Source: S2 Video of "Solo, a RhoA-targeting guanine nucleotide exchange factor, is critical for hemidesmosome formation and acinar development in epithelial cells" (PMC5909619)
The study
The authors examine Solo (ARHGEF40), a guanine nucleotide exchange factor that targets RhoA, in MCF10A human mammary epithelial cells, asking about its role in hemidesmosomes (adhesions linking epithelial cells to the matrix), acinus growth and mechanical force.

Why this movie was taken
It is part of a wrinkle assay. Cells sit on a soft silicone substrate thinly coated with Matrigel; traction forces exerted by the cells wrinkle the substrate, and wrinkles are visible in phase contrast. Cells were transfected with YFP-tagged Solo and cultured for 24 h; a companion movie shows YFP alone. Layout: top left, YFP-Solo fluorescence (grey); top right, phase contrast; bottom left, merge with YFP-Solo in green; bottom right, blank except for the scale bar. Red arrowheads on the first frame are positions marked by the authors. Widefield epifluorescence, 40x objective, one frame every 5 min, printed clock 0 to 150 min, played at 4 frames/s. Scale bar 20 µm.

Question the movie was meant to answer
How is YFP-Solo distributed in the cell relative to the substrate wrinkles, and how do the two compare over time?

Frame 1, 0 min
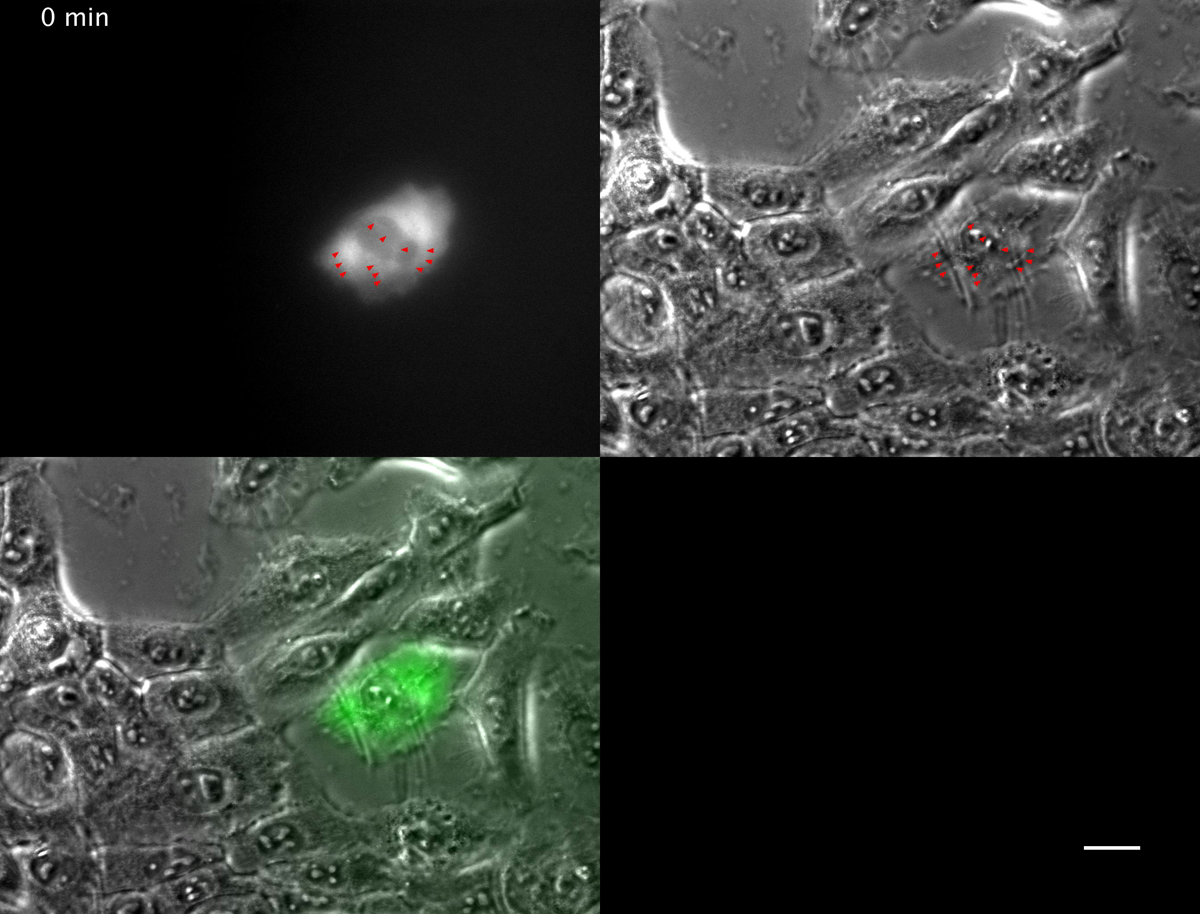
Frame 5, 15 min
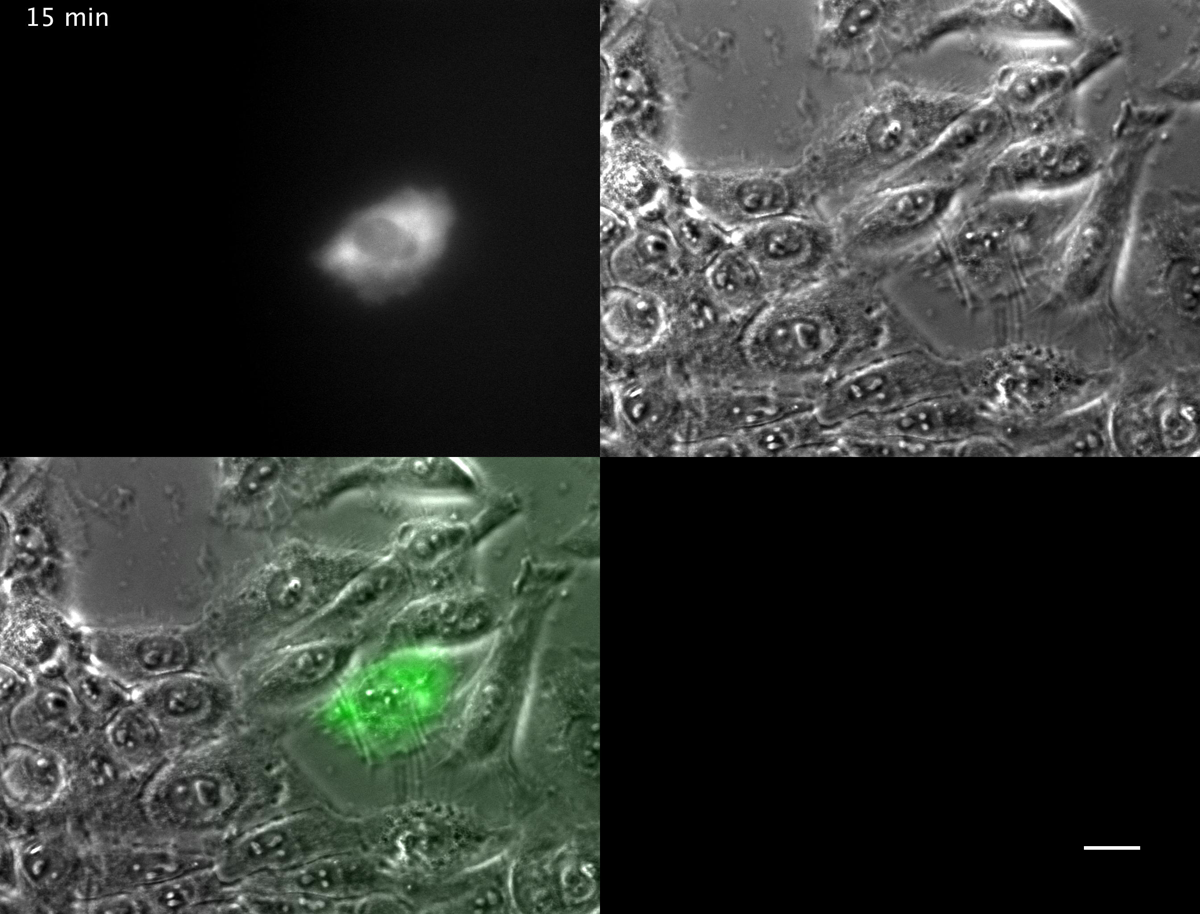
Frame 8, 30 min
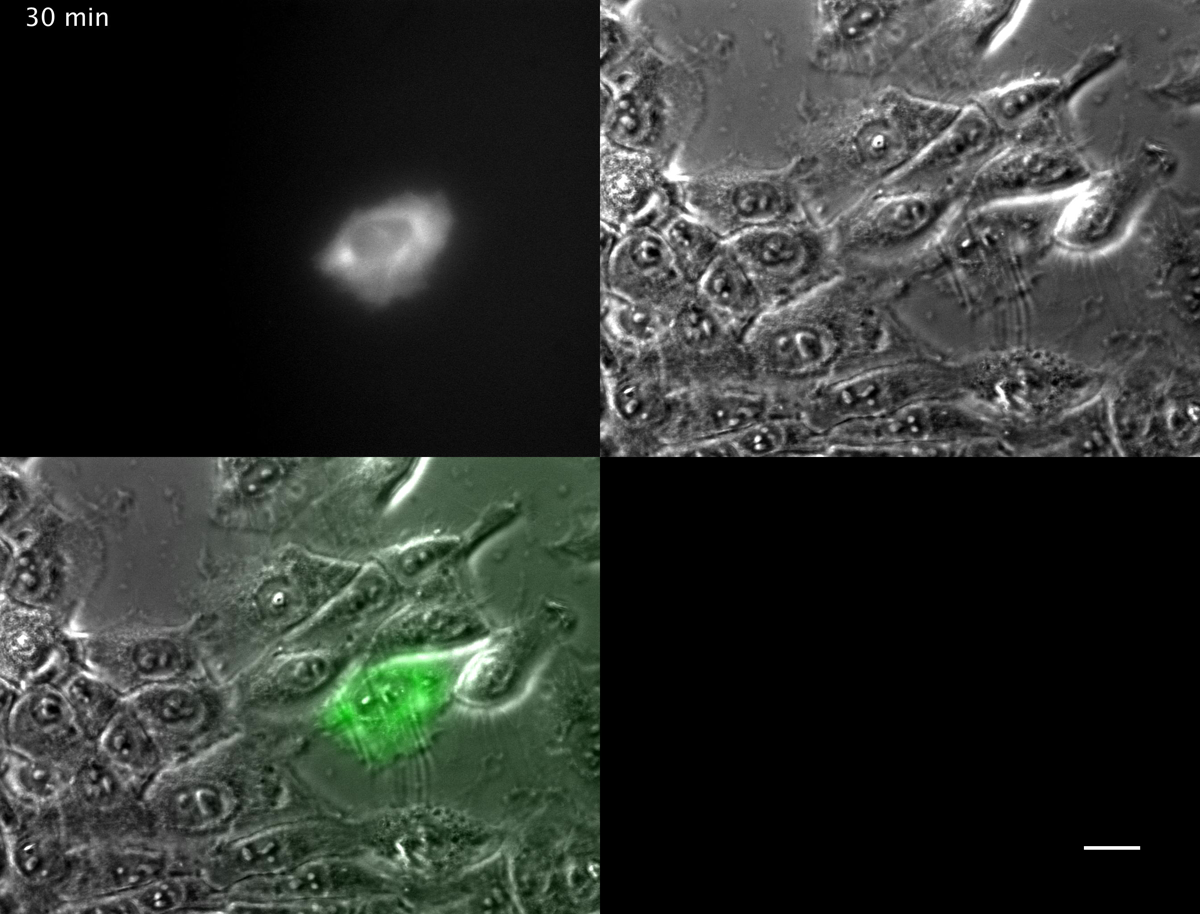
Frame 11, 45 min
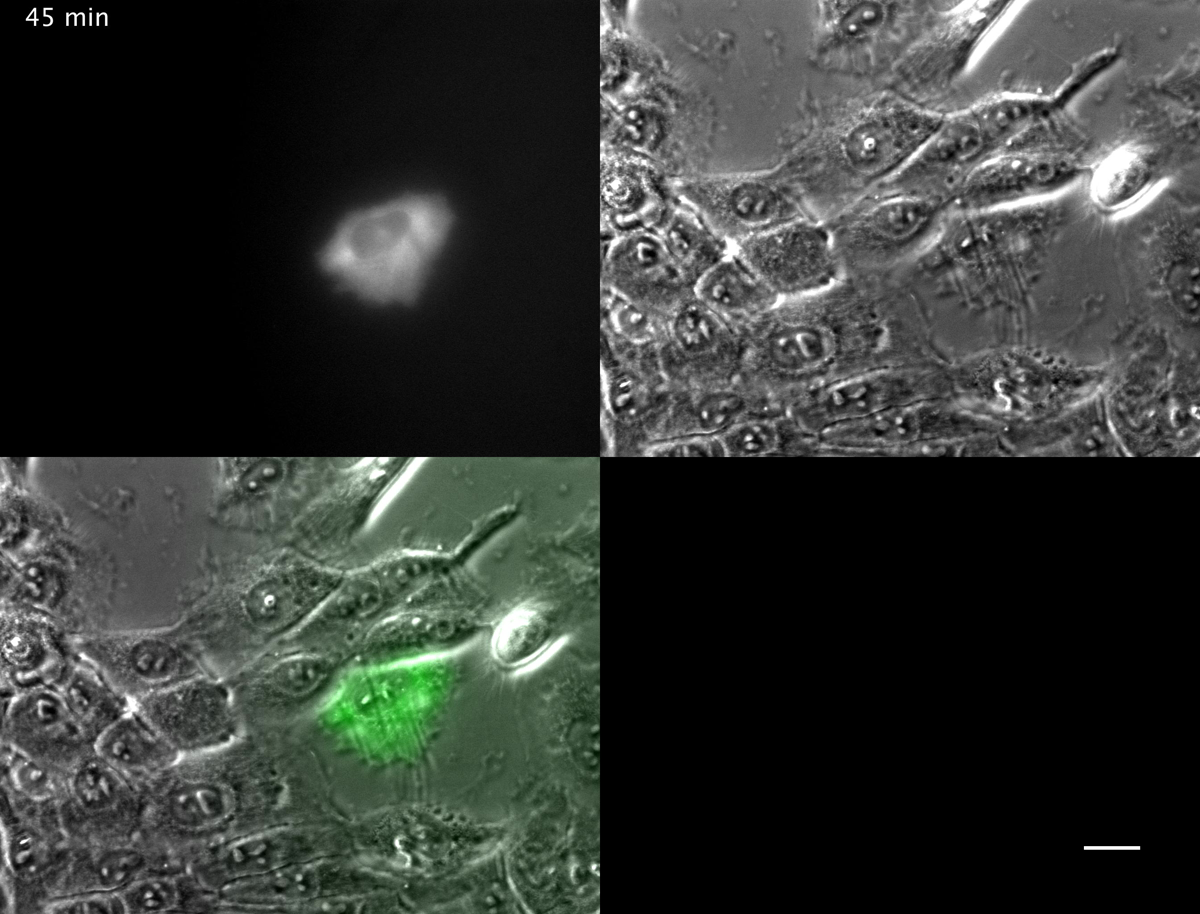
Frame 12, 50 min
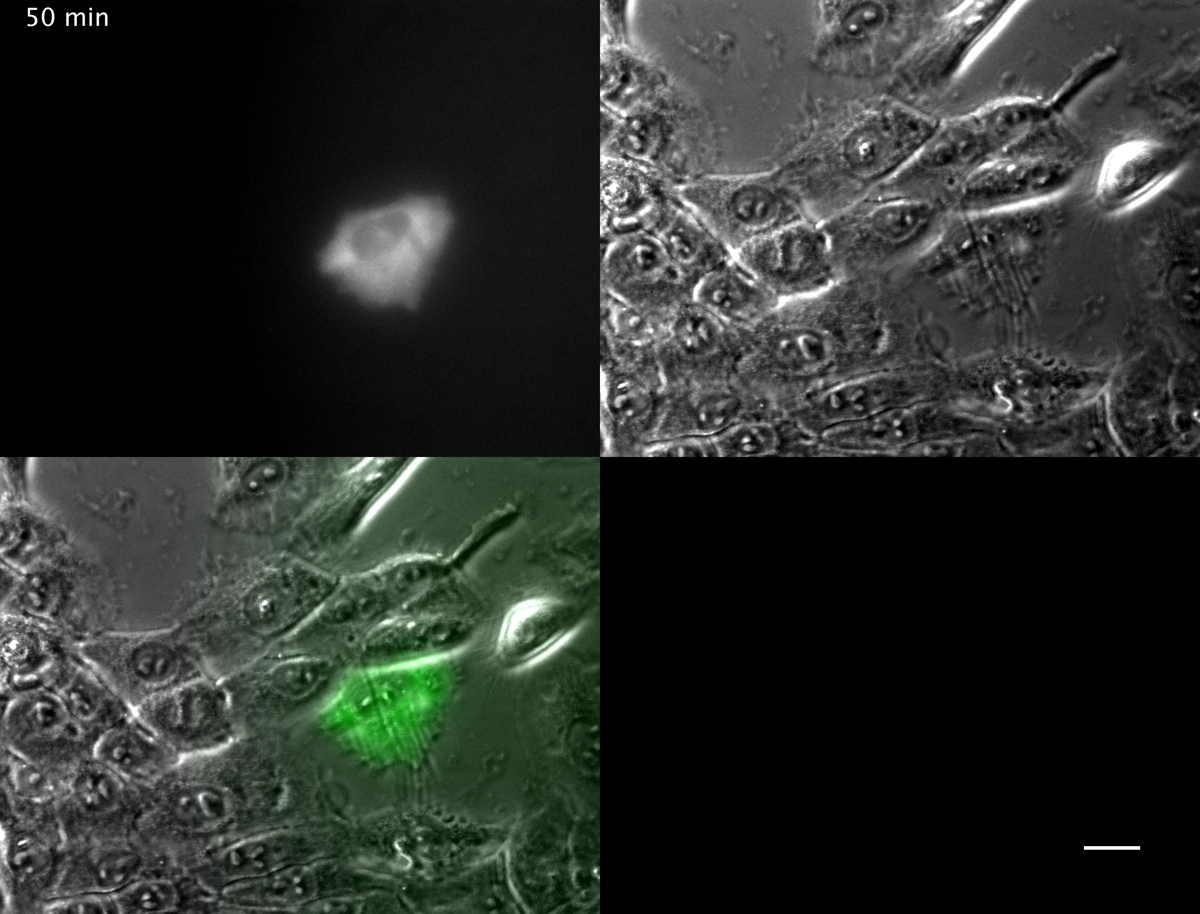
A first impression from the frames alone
The Solo cell turns its long axis to lie along its own folds, before the fold field turns. Frames: the YFP outline starts as an oval lying across the first straight folds, with bright ends. It passes through a triangle with a growing lower tip from about 45 min, and ends tapered roughly along the direction of those folds. The tip advances stepwise from about 30 to 100 min. The straight folds are lost, and curved ones appear, only at 110-115 min. Established: compression folds form across the main pull, and cells can be guided by ridges. Inference: the cell may extend along topography it made itself and so change its traction axis. That feedback would order events as folds, then shape, then new folds. It would also account for Solo drifting to the advancing half without recruitment by tension. Only one cell shows this, and free space below is a competing cause.

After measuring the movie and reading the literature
Cell swings partway toward folds beneath it
One breast epithelial cell making tagged Solo protein (1 of 1 filmed) changed from an oval lying across the substrate folds to a weakly tapered shape about 35 degrees off them, but the main folds did not turn, a control cell moved the opposite way, and dividing neighbours could explain the change.

What fails first: the proposed order was folds, then shape, then new folds. The last step is not there. Fold angle under the right-lower half of the cell is 101-113 degrees before and 107-114 after the supposed turn. The curved folds appear to continue from straight ones, bent at their lower end where a daughter cell arrives. Part of the field fades, and the central-left angle drops in the last three frames in poor contrast. The tests that could show guidance (more cells, free space off the fold direction, force maps) cannot be run here.

What is seen, in 1 of 1 YFP-Solo cell: an oval at 31 degrees lies over folds near 105 degrees, the usual geometry since wrinkles run mostly perpendicular to the main traction. The axis stays there until about 80 minutes, passes 54 at 95 minutes and ends at 77, at either threshold. This is reshaping rather than rotation: aspect ratio falls from 1.46 to 1.09 and recovers only to 1.22. Growth below accounts for most of it; loss above alone would not move the axis. Stage drift is at most 2 pixels in frames 6-22, where it can be measured.

Alignment is partial. The gap to the folds closes from about 74 to about 35 degrees. The net tip path, 108 degrees, favours guidance; its stages, 97, 146 and 55, do not.

Neighbours offer another cause. The directional spreads begin to change at frames 7-8, as the right-hand cell sweeps over the edge and rounds to divide, and the axis swings in frames 20-23 as its daughters re-spread. Aspect ratio alone dates the onset to frame 5, slightly early for this. Open ground lies below, and folds bridged it to the lower neighbour from the start, ahead of the tip. Fold direction, free space and a possible traction link therefore point one way, and this movie cannot separate them.

In the YFP control, one cell turned from 87 to about 117 degrees while elongating across folds at roughly 30-48 degrees (25 of 33 patches). That is the opposite of the claim, though the filter gave a false direction on bare substrate, so the control angle is supported mainly by patch agreement and by eye.

The paper, including Fig 6 and S3 Fig, does not treat cell orientation. Self-made guidance is known for collagen fibres, and alignment to imposed wrinkles is known. Verdict: a real, partial axis change in one cell; cause untested; guidance by folds possible but not supported.

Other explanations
1. Guidance by folds (about 12%). FOR: folds precede the shape change; growth is largest toward 270-300 deg; net tip direction is 108 deg; the tip advances over folds already there. AGAINST: the cell ends about 35 deg off; the tip path is not steady; the fold field does not turn, so the return half of the loop is missing; 1 of 1 measured control cell elongated across its folds; free space and the lower neighbour lie the same way. That the cell made the folds itself is also untested.
2. Common traction axis with the lower neighbour (about 25%): bridging folds and tip growth both follow one pull. FOR: bridging folds from frame 2. AGAINST: no force map, and which cell makes them is unknown.
3. Segmentation or near-round artefact (about 5%). FOR: AR is below 1.25 from frame 15. AGAINST: thresholds agree and spreads change by 14-27%.
Remainder: other causes. A Solo-specific effect is untestable: one YFP-Solo cell, and control cells change axis too.

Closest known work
Nearest: PMC8956187 (passages read): single HT-1080 cells align collagen fibres that then guide them. Same: self-generated guidance. Differs: fibres, with crosslinked controls and persistence measured; here elastic folds, one cell, no control for cause.
PMC6373915 (passages read): fibroblast nuclei align with triggered wrinkles within 8 h. Same: alignment to newly formed wrinkles. Differs: imposed wrinkles, population data.
PMC9010416 (passages read): wrinkles mostly perpendicular to principal traction; fits the starting geometry.
PMC11168750 and PMC5394287 (abstracts in search only, not opened): macrophage actin on wrinkles; contact guidance by constrained adhesions.
Left as new: only the untested possibility that epithelial cells extend along elastomer folds made by themselves or neighbours. No hit in eight searches reported it; coverage is open titles and abstracts.

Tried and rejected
Whole-mask structure tensor: dominated by nuclear spots and halo (coherence at most 0.15); replaced by fold-only regions. Corridor fold angle after frame 22: tip fills it. Lag between cell and fold angles: not meaningful, as the fold angle does not change. Kymograph: shows folds ahead of the tip, but too contaminated after frame 23 to establish fold identity. Structure tensor in the control: too incoherent. Directional line filter: found the known main-movie folds (111 deg) but also gave a strong false direction (90 deg) on a bare patch, so its scores are no proof; the control fold angle rests on agreement between patches and the picture; 8 of 33 patches disagreed, mostly early. Whole-panel registration as a drift test: follows moving cells, not the stage.

